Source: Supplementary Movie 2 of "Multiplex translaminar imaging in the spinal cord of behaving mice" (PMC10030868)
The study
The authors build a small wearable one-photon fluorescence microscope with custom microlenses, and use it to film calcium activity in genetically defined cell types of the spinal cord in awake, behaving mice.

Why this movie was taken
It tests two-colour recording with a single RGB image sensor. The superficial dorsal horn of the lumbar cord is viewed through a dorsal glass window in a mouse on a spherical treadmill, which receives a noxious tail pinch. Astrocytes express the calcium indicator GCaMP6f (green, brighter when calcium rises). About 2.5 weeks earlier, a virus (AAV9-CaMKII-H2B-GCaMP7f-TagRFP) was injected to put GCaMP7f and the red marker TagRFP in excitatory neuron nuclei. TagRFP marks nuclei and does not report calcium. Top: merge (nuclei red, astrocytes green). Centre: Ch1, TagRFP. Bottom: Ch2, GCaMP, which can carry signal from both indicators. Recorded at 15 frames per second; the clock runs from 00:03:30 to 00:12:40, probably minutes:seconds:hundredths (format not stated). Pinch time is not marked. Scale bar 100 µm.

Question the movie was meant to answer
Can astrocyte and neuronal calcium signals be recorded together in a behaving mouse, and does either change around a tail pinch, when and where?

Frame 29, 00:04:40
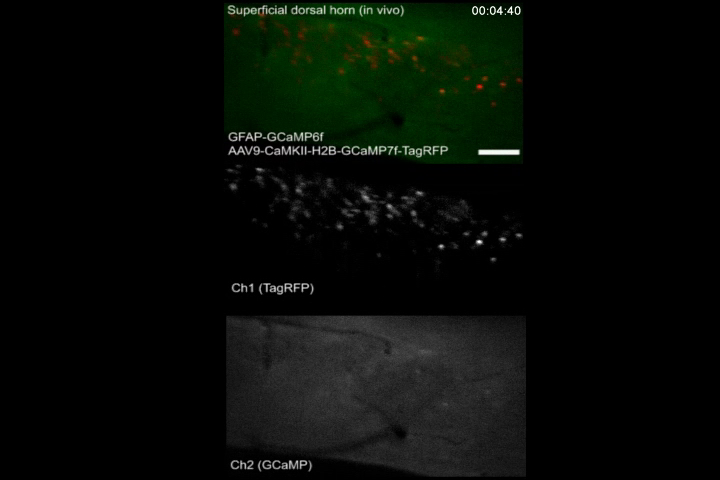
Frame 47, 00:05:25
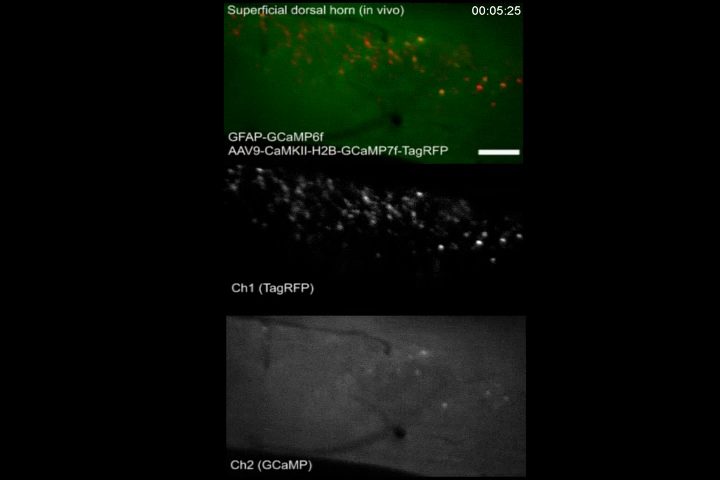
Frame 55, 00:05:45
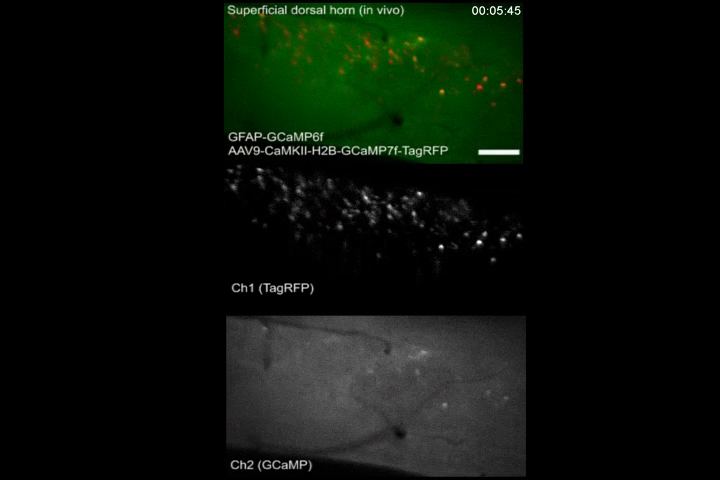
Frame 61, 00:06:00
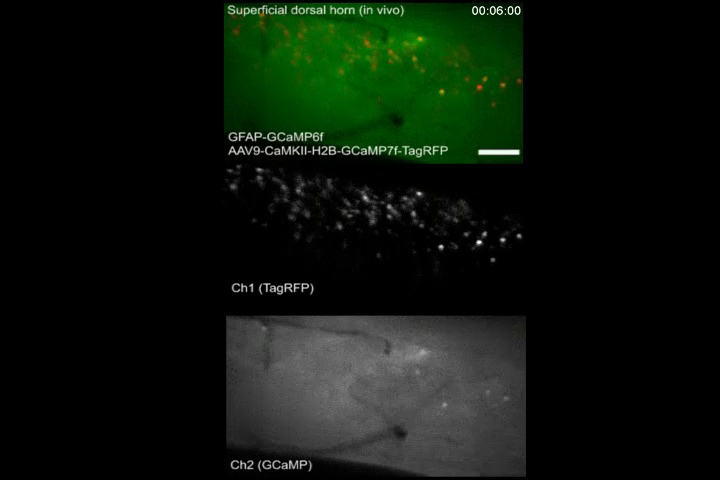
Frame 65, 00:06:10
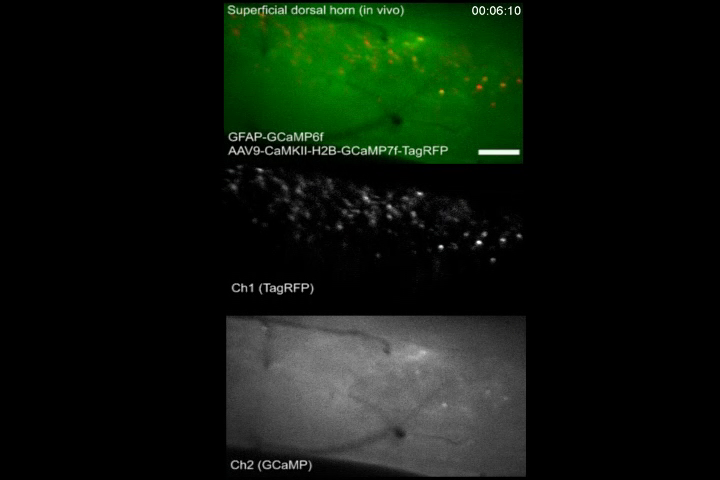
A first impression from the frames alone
The strongest local astrocyte patches form where neurons lit up first, but not beside every active neuron. Seen: GCaMP spots appear early at nuclei beside the bent vessel and at the isolated nucleus. Later the brightest broad patch forms over the first site, and soft patches without clear TagRFP partners form beside the second. Active nuclei farther along the sparser end gain no comparable patch. Established: astrocytes can respond to local glutamate as well as to noradrenaline. Inference: local neuronal drive may add to a shared one, and only some active neurons may engage the astrocytes next to them. Scattered nuclear light is an alternative near the first site.

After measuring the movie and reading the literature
Peak astrocyte glow does not track active neurons
In one tail-pinch recording from one mouse's spinal cord, the astrocyte glow looks strongest where neurons lit up first, but at its peak the tissue around 16 active nuclei brightened no more than around 66 silent ones; a small excess near active nuclei appears only as the glow fades, and cannot be separated from leftover green light of the neurons themselves.

The dorsal horn's excitatory neurons report a pinch quickly; its astrocytes follow in near unison. The question is whether astrocytes respond most beside the neurons that fired first. What would settle it (repeat pinches, silent trials, separate colours, receptor block) is absent, so cause is untested. This is one pinch in one mouse.

Seen: 16 of 82 detected nuclei brighten early, in frames 39-52. Local signal starts near frame 20 at the two named nuclei and near frame 63 in the two soft patches. The paper states this order and has ROIs at these places.

The spatial claim fails at the peak. Rings around 16 active nuclei gain 3.7%, around 66 silent ones 3.2% (p=0.52); 9 of 16 exceed the silent median. Bright off-nucleus patches are no closer to active nuclei than to shuffled ones. The test finds the glow of the nuclei in frames 27-34 and an implanted 10% gain at all active nuclei, but misses 5%, or 10% at half of them. The bent-vessel patch is the brightest in the raw movie because it is bright at rest (98th percentile) and then clips; relative to its own baseline it is at the 76th percentile. The claimed contrast with the sparse end is absent: rings there are at the 59th and 72nd percentiles, those of the isolated and bent-vessel nuclei at the 46th and 56th.

Three results go the other way. Patch A, about 37 um from the isolated nucleus, is a real, slow local event, although 26% of the off-nucleus tissue lies within that distance of an active nucleus. One nucleus, 53,191, has a ring at the 96th-98th percentile. And as the response fades, rings around active nuclei stay brighter: 8.2% against 2.6% (p=0.005), and 7.1% against 3.1% (11 of 16, p=0.034) after subtracting the measured nuclear halo; a rigid-shift test gives p=0.007. Doubling the halo removes it (p=0.23). It shows no dose relation: the isolated and bent-vessel nuclei, the strongest early, show none of it (-5% and 0%). Slow nuclear light from in-focus and deeper neurons could produce it, but with two green indicators I can only infer that.

Uneven astrocyte gain also occurs in Movie 3, without a nuclear indicator.

The best account is a shared astrocyte response over uneven tissue. Coordinated pinch-evoked events are known in awake mice, and descending noradrenaline drives these cells after formalin; that it acts here is inference. Weak or late local drive remains possible, at about one in ten.

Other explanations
1. Local neuronal drive adds to a shared drive (the reader's reading), about 13%. For: the late ring excess; patch A about 37 um from the isolated nucleus, emerging about 40 frames later. Against: nothing at the peak; no dose relation; the two named nuclei have average or below-average rings even late; 26% of off-nucleus tissue lies within 15 px of an active nucleus, 14% of a strong one, so one patch at 15 px is weak evidence. Not excluded: gains of 5% or less, or 10% at only half the cells.
2. Scattered nuclear GCaMP7f makes the named patches, about 10%. For: halo clearly present early; clipping and overlap at the bent vessel, where the off-nucleus excess starts early (frame 46). Against, for A and B: they emerge at frame 63 and peak at 90 and 76, while the isolated nucleus's excess peaks at 58.
3. Patch A is itself a deep or TagRFP-poor neuron, about 5%. Its slow decay fits; early TagRFP of 1.1 does not; untested.
4. Motion or focus artefact: under 2%; shifts about 1 px or less and vessels stay put. The Ch1 rise at the peak (4.7 to 11) fits incomplete unmixing (inference).

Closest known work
Nearest: PMC4853475 (opened). Same: awake-mouse tail pinch, dorsal horn. High-amplitude pinch evoked large-scale coordinated astrocyte events (63.9% of 97 stimuli, 4 mice), over at least 1 mm and bilaterally, latency about 3.75 s, and the authors suggest a supraspinal trigger. Different: the astrocyte experiments read there do not pair neurons and astrocytes in one field.
PMC10030868 (source; opened): same recording; order and spread reported, no local test found.
PMC8108464 (opened): formalin-evoked dorsal horn astrocyte calcium needs descending locus coeruleus input and alpha1A receptors, with a residual response; anaesthetised, other stimulus, no nearby-neuron test in the passages read.
PMC3465214 (opened): barrel cortex neurons and astrocytes imaged together; pairwise correlation 0.40 with whisker stimulation against 0.25 without; correlation in time, not distance.
PMC11649242, PMC7378834: openings only.
Left as new: only an unexplained late ring excess in one recording, without a cause; nothing established.

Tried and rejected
Duplicate frames, drift, saturation. Ring tests in dF, dF/F, local excess and normalised excess. Excluding the bent cluster (null). Implanted-gain power test. Patch distance to shuffled labels: dF/F patches at frames 127-136 gave p=0.005 with nuclei included, several of them nuclei themselves; p=0.16 with nuclei masked. My first draft put the late ring excess mostly down to nuclear halo from one median ratio; subtracting a measured halo removed only part of it, so that claim is withdrawn and replaced by 'not separable'. Separating the two green indicators by colour is not possible.

